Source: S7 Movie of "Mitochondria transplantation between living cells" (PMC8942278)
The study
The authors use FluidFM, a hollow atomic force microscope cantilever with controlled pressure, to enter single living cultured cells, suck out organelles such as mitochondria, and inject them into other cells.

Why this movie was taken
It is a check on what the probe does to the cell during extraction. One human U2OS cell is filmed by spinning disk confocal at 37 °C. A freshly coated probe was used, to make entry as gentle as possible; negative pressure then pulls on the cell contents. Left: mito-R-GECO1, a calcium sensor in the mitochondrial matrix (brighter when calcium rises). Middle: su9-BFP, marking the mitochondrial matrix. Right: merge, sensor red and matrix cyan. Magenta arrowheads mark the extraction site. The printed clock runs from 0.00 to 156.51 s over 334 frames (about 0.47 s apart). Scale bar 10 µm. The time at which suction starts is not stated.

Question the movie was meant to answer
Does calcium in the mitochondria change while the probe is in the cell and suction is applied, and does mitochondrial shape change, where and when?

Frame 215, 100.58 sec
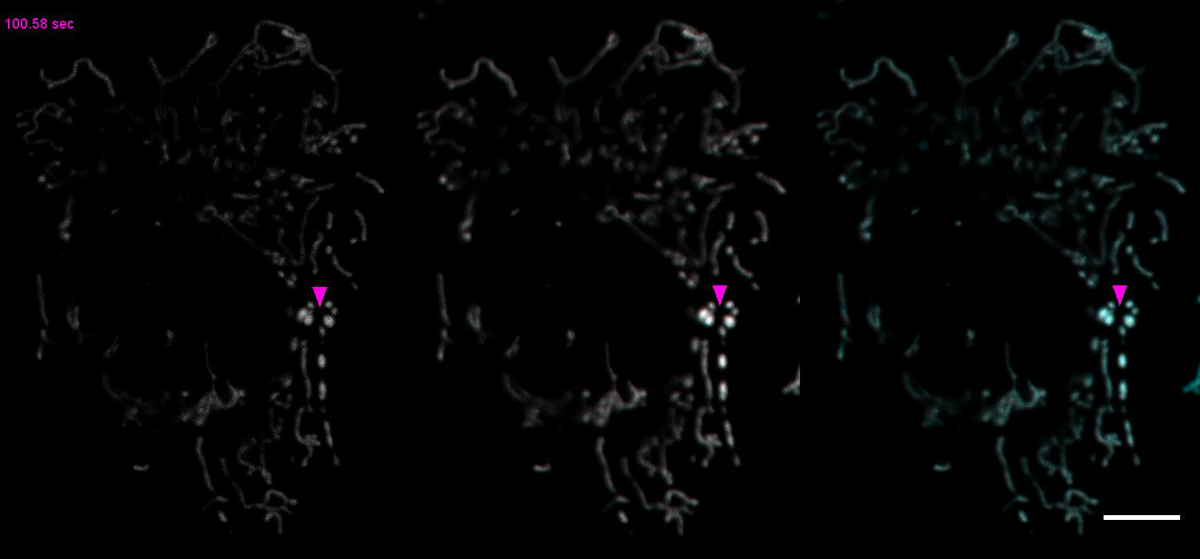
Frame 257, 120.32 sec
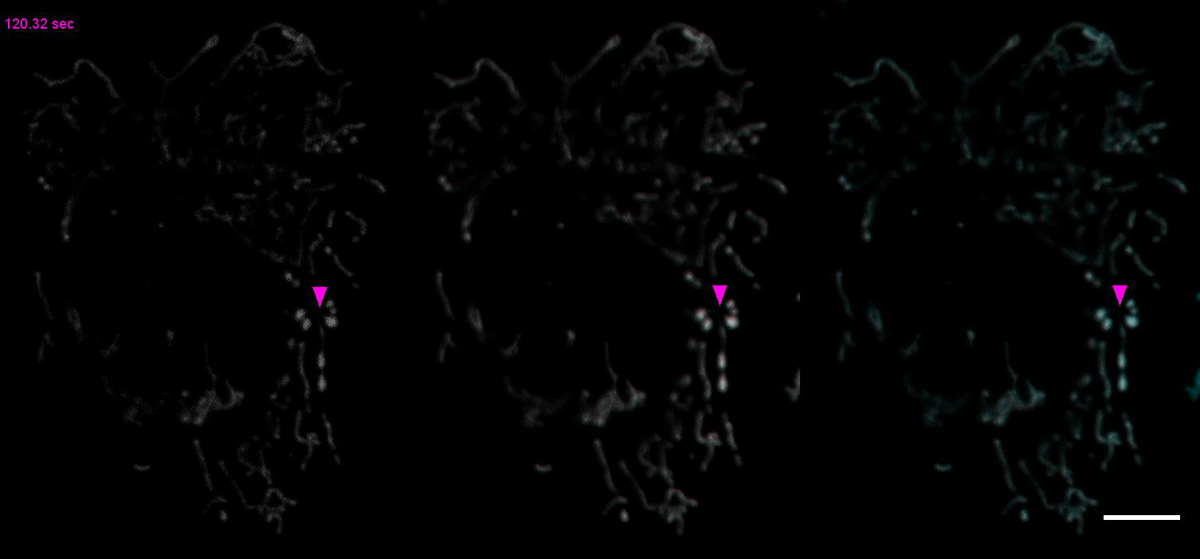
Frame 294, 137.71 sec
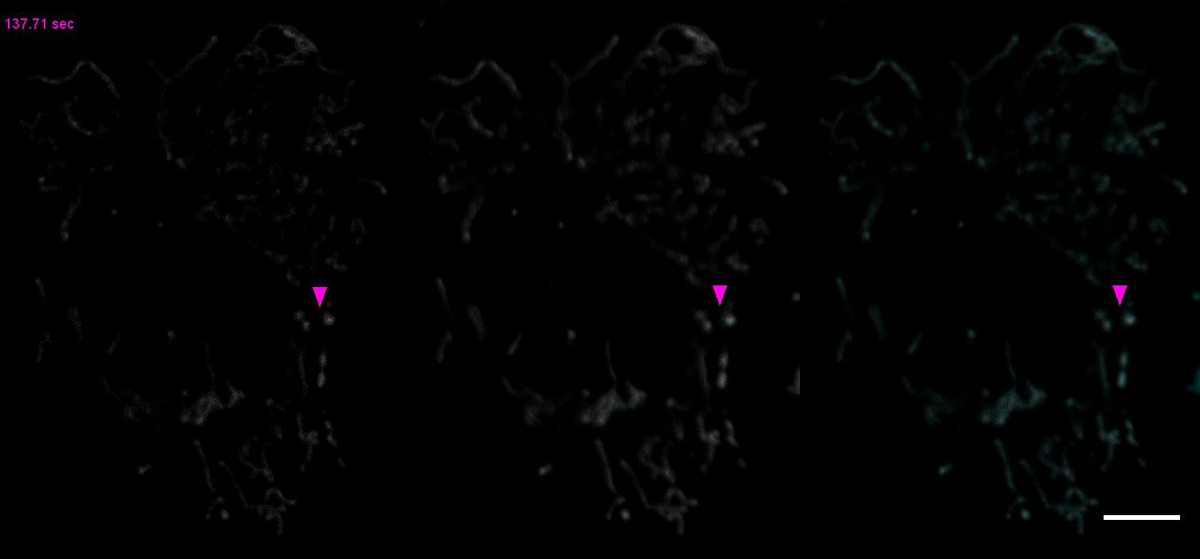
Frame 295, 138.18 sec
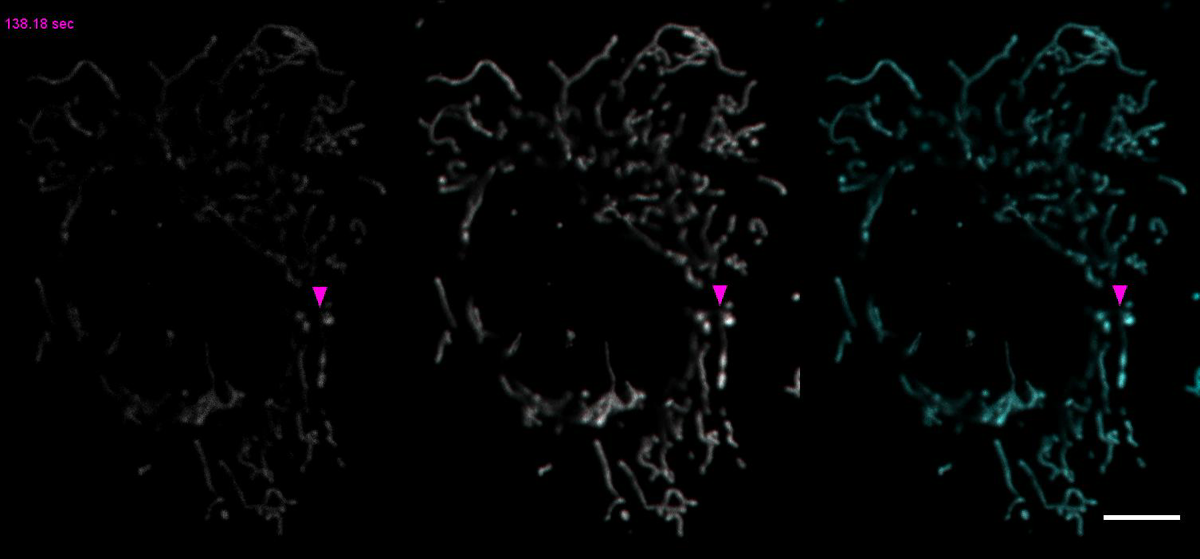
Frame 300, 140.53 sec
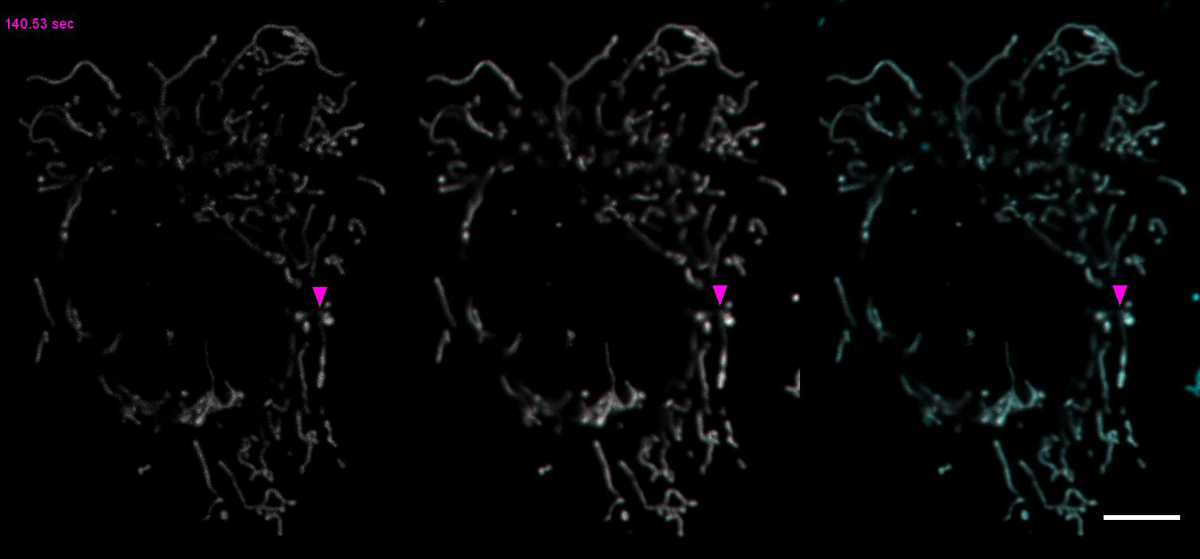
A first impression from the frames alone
One tubule pearls along most of its length, then regains a shaft above but stays cut below. Seen: by about 97-101 s the smooth shaft becomes beads and short rods, with gaps up to about 19 µm from the probe. A faint neck and upper strand return from about 110 s. In the sharp final frames the upper 11 µm or so is continuous with a residual neck, while a gap of about 3 µm below persists. Established: membrane tubes under tension can pearl and refill when tension falls. Inference: upper necks stayed open, and a lower neck failed or emptied. The reversible and irreversible outcomes lie in one organelle under the same load, so the movie may bracket the threshold between pinching and scission. Refusion and the focus drift during recovery are the main alternatives.

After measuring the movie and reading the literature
Sucked-on mitochondrion beads, then partly heals, partly breaks
When suction pulls on one long mitochondrion it turns into a string of beads; afterwards the part near the probe smooths out again while the far part stays in separate pieces, an outcome the authors already describe.

What cannot be tested here comes first: S7 has no outer-membrane label, pressure record, z-stack or photobleaching. Shape change is seen; open necks, scission and their cause are inferred.

One long outer mitochondrion, in one cell, is smooth until about 94 s and then pearls within about 4 s. Its two upper necks lose matrix signal from over 0.8 of reference to about 0.02 by 98.2 s, and the lower necks follow by 101-105 s. The calcium sensor relative to BFP shows no step at that time.

From about 109-111 s, 2 of 2 measured upper necks refill, the second lagging by 1-7 s, and in the bright final frames the upper 11 µm is one continuous rod. Below it a gap of about 3 µm reads 0-4 grey levels against about 115. The first reader undercounted: the lower part ends as three fragments with three gaps. The most distal neck partly refilled to 0.38-0.40 at about 112 s and was then lost. Caution is needed, because an upper neck also vanished in the dim frames and came back.

An out-of-focus tubule is unlikely: S8, the same cell later, still shows the gap, matched by eye. The best independent case is one S6 tubule with an outer-membrane label. Outer membrane spans its necks during pearling, proximal pearls refill, and the outer membrane then parts at one distal site between frames 74 and 76. The mixed outcome was clear in 1 of 5 other movies opened. Refilling of joined necks with division elsewhere is the best account, about 70%.

The claim that one load brackets a threshold is not supported. Load along the tubule is unknown, and one neck was lost after partly reopening. A simple alternative, that thin places break, also failed: two of three gaps were at thin sites, but the largest was at a site at least as thick as the necks that recovered.

The source paper states the main result: outer membrane separates at one or more constrictions while the rest relaxes and recovers. S5C Fig marks fission in a panel with suction off, and S6C Fig shows full reversal. S1 Text reports no calcium change in S7. Divide-or-recover after force is also known elsewhere (PMC5679753; PMC10998583). What is left is a description of one tubule, of low interest.

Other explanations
1. Upper necks were cut and refused: about 15%. For: matrix at floor for about 10 s, and a 1-7 s lag between necks. Against: graded refilling; outer membrane continuous through matrix gaps in the one S6 tubule. Untested in S7.
2. Lower gap is a matrix-free but joined membrane tube: about 10%. For: S6 shows matrix gaps with intact outer membrane. Against: the gap lasts to 156 s and into S8, with pieces rearranged.
3. Lower gap is a tubule out of plane: about 3%. Against: sharp neighbours on both sides, and still a gap in S8. No z-stack.
4. Display floor or bleaching: about 2% for the final gap; it does explain N1 vanishing and may explain part of N4's late loss.
5. Calcium-triggered beading: unlikely. GECO/BFP of the tubule relative to the far lower network was 0.95 at frames 170-200 and 0.96-0.98 at frames 206-260, with no step at pearling. Relative to the upper network it drifts 0.88 to 0.98 with no step either. S8, by contrast, shows a cell-wide GECO rise with beading.

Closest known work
Nearest: PMC8942278 (source; passages opened), same tool, cell type and mixed outcome. Left as new: only the description of this one tubule, in particular three lower gaps and the brief reopening of one distal neck.

PMC5679753 (Helle 2017; passages opened): AFM or Shigella pressure thins mitochondria, which then divide (36 of 41) or, without DRP1, usually recover (10 fissions in 41). Differs: compression; outcomes compared between organelles.

PMC10998583 (tail-autotomy 2024; passages opened): pulled tubules disconnect or retract; sustained force favours division. Differs: motor pulling, single tails.

PMC13627768 (pearling review 2026; passages opened): reversal common, scission separate, no critical value measured in living mitochondria.

PMC11617631 (double-membrane tubes 2024; passages opened): theory and in vitro scission under tension.

Mahecic 2021: not opened; its abstract, quoted within S1 Text, says constrictions divide or reverse and lower tension makes division less likely.

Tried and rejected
Starting calibre as predictor: rejected as a rule. 2 of 3 S7 gaps were at thin sites, the largest was not; in S6 an unbroken site (88) was as thin as the breaking region (81-99). Matrix transfer across the gap: upper/lower ratio stayed about 2 (2.08 to 1.95), though it ranged 1.63-2.25, so small flow cannot be excluded. Repeated frames: none. Kymograph blocks at frames 28-70 are the tubule leaving the fixed trace; those at 269-294 coincide with movement and dim signal. My earlier wording that both upper necks recovered almost together was too strong and is withdrawn. Searches found no paper on neck fate within one pearled tubule beyond those listed.

